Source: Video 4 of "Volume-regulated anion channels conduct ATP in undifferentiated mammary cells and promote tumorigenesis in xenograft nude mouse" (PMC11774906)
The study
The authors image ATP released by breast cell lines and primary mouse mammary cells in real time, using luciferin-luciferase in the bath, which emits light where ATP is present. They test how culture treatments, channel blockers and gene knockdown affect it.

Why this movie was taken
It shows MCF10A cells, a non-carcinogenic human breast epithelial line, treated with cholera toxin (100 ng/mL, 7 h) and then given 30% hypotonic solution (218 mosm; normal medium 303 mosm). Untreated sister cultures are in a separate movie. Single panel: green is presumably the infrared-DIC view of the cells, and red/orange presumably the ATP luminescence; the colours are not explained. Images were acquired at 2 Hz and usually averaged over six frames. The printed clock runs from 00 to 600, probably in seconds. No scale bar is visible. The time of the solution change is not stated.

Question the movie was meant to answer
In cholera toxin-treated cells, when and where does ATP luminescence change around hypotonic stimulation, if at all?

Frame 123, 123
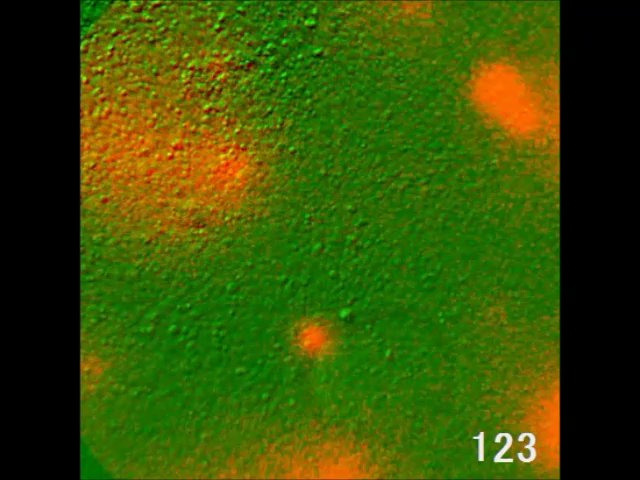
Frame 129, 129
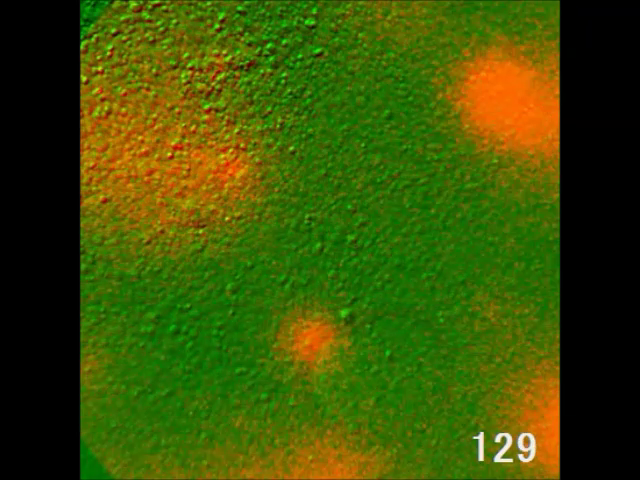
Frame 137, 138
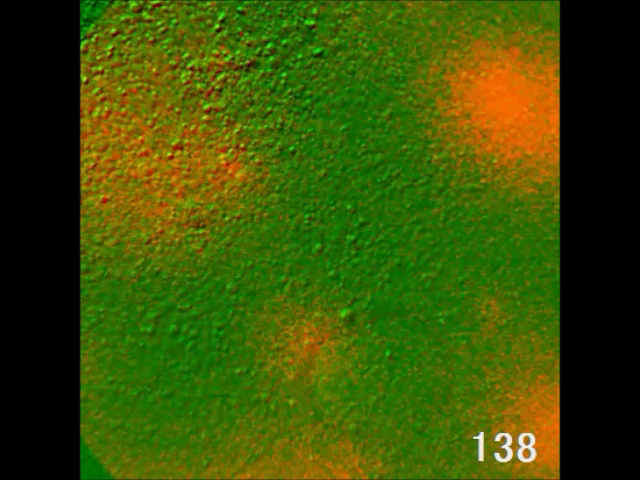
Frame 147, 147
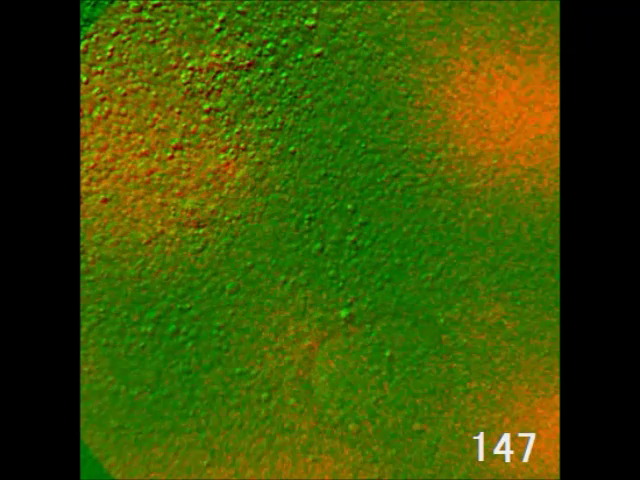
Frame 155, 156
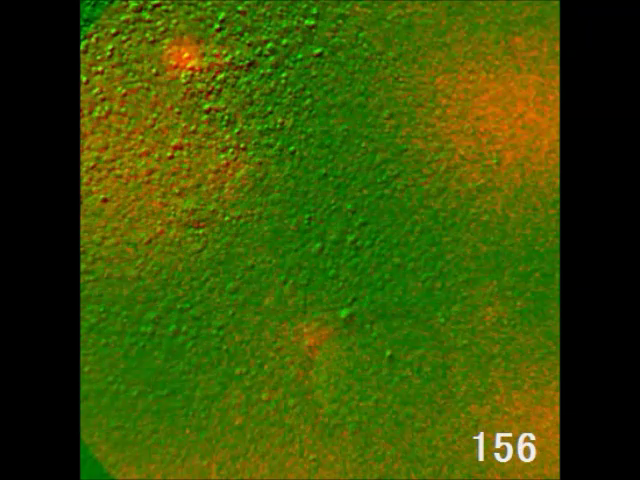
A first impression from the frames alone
One site releases ATP twice, about 33 s apart, and the second release is weaker. Seen in frames: the site fires at 120, is blurred by about 147, shows a compact focus again at 153 within about one cell width, and keeps a weak focus past 183. Inference: it is the only clear refire among more than 20 sites. One rupture that empties a cell does not easily give a second focus. A refilled vesicle pool, a reopened channel or a resealing membrane tear would. The smaller second release suggests partial refilling or partial inactivation. An immediate neighbour firing is the main rival.

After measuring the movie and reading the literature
Two ATP bursts from nearly one spot
At one place in a sheet of breast epithelial cells, a bright burst of ATP faded away and about 33 seconds later a dimmer release began within roughly one cell's width, but the film cannot tell whether the same cell or its neighbour released it.

What cannot be shown comes first: this film has no scale, no dye and no resolved cell borders, so it cannot say whether one cell fired twice. It shows one instance: 1 short-delay pair among 15 accepted detections.

Cholera toxin-treated MCF10A cells answer hypotonic stress with brief, local ATP bursts. At one site on the edge of a faint circle, light appears at frame 119, nearly saturates at 123-125, spreads, and its focus is almost gone at frame 149. In the next distinct image, frame 151, a compact focus is back. The gap is about 33 s. In a whole-field map of the change the return scores z=6.9, second only to another visible burst, although a stricter two-image test gives 4.9. The surroundings stay flat, so background and compression explain it poorly.

The second event has about one third of the first's peak rate and a little over half its total, both upper bounds. Two other isolated sites have long tails at similar rates without a second onset (0 of 2), so this may also be a long release interrupted for about 10 s.

The weighted centres differ by 2.5 px, just inside simulated noise at onset, with some later images outside it; smoothed peaks differ by 7 px. If a pixel is about 4 µm, an inference, that is one cell or the next. Chance predicts 0.04 such pairs, but the event was chosen beforehand and the threshold lowered to recover it, so p=0.04 is generous.

The result does not repeat where it could be measured. In the DCPIB movie, 111 detections gave one short-delay pair within 6 px, as chance predicts. Over all delays, pairs within 9 px were enriched (18 against 8.0) and those within 6 px were not (4 against 3.6), which hints at responsive neighbours; it is one of four settings. One pair there fell on the same pixel 243 s apart.

The paper describes intermittent sharp release, leaves its pathway open and does not mention refiring. Fig. 1D overlaps too much to show it; one Fig. 1B trace has a double peak. Point bursts by lysis are known in A549 cells, and reversible membrane injury that releases ATP and reseals within seconds to minutes is known in osteoblasts. Refilling, reopening and tear-and-reseal are untested here.

Verdict: a real second release at a cell-sized place, seen once. A neighbour is slightly the better bet. Higher magnification with a membrane-impermeant dye would decide.

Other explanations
(1) Neighbouring cell, about 55%. For: smoothed peaks 7 px apart; in Video5, pairs within 9 px at any delay exceed jittered positions (18 against 8.0, p=0.002), while pairs within 6 px do not (4 against 3.6, p=0.48), which hints at patches of responsive neighbours. Against: that is one of four settings; the weighted-centre shift at the second onset is within simulated noise. (2) Same cell, about 35%. For: weighted centre just inside noise; in Video5 one stricter pair lies at exactly the same pixel, 243 s apart. Against: that stricter Video5 search found 2 pairs against 1.3 expected (p=0.37), and no short-delay excess. (3) One long release with a dip of about 10 s: up to 10% together with artefact. For: two other isolated sites, (243,266) and (396,268), show long tails at rates of about 10-20k, similar to the second event here (12-28k), and 0 of these 2 shows a separate second onset. Against: here the rate falls to about zero before a step back up, while the surrounding ring stays at 63-72. (4) Repeated frames or compression: unlikely, as the second event spans many distinct images. A cell that tears and then leaks, vesicle refilling and channel reopening are all versions of (2) that this movie cannot separate. The DIC pattern at the site correlates 0.93-0.96 with its pre-burst image throughout; this shows no gross loss of structure but does not exclude lysis.

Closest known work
Nearest for the event itself: PMC11774906 (opened), same movie and kind of event; refiring is not described, though one Fig. 1B trace is double-peaked. PMC8307140 (opened, passages): serum-deprived A549 cells give point ATP bursts under hypotonic stress, co-localised with propidium iodide uptake and read as single-cell lysis; no second burst at one site in the passages read. PMC6205812 (opened, passages): mechanically injured osteoblasts release ATP through reversible membrane lesions, minor ones resealing within 10 s and intermediate ones in 20-180 s; similar time scale, other cells and stimulus, no refire in the passages read. PMC3776935 (abstract only, not opened): vesicular ATP release from renal epithelium under hypotonic stress. Left as new: only one measured instance of a second, dimmer onset within about a cell width after 33 s.

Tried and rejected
A first detection mask covered only part of the field and was corrected. Detectors at a threshold of 6 or above missed the second event; it was recovered only at 4.5 with focus strength above 25, and Video5 was searched again at that setting, which makes its counts noisier. The 7 px peak shift was not taken as proof of two cells, because the weighted centre moves only 2.5 px. The count of more than 20 sites was not reproduced: 27 raw detections at the strict setting include moving streaks during the solution change, and the final setting accepted 15. A second dim focus near (491,309) appears at frame 110 and stays at about 21-33 until about frame 155, above control windows (97.5% about 12-17), then becomes hard to separate from them; a dim emitter without a burst therefore exists elsewhere in the field. The diffusion fit chose 20 px²/s at two sites and the edge of the tested range (30) at a third, so the scale inferred from it is rough.

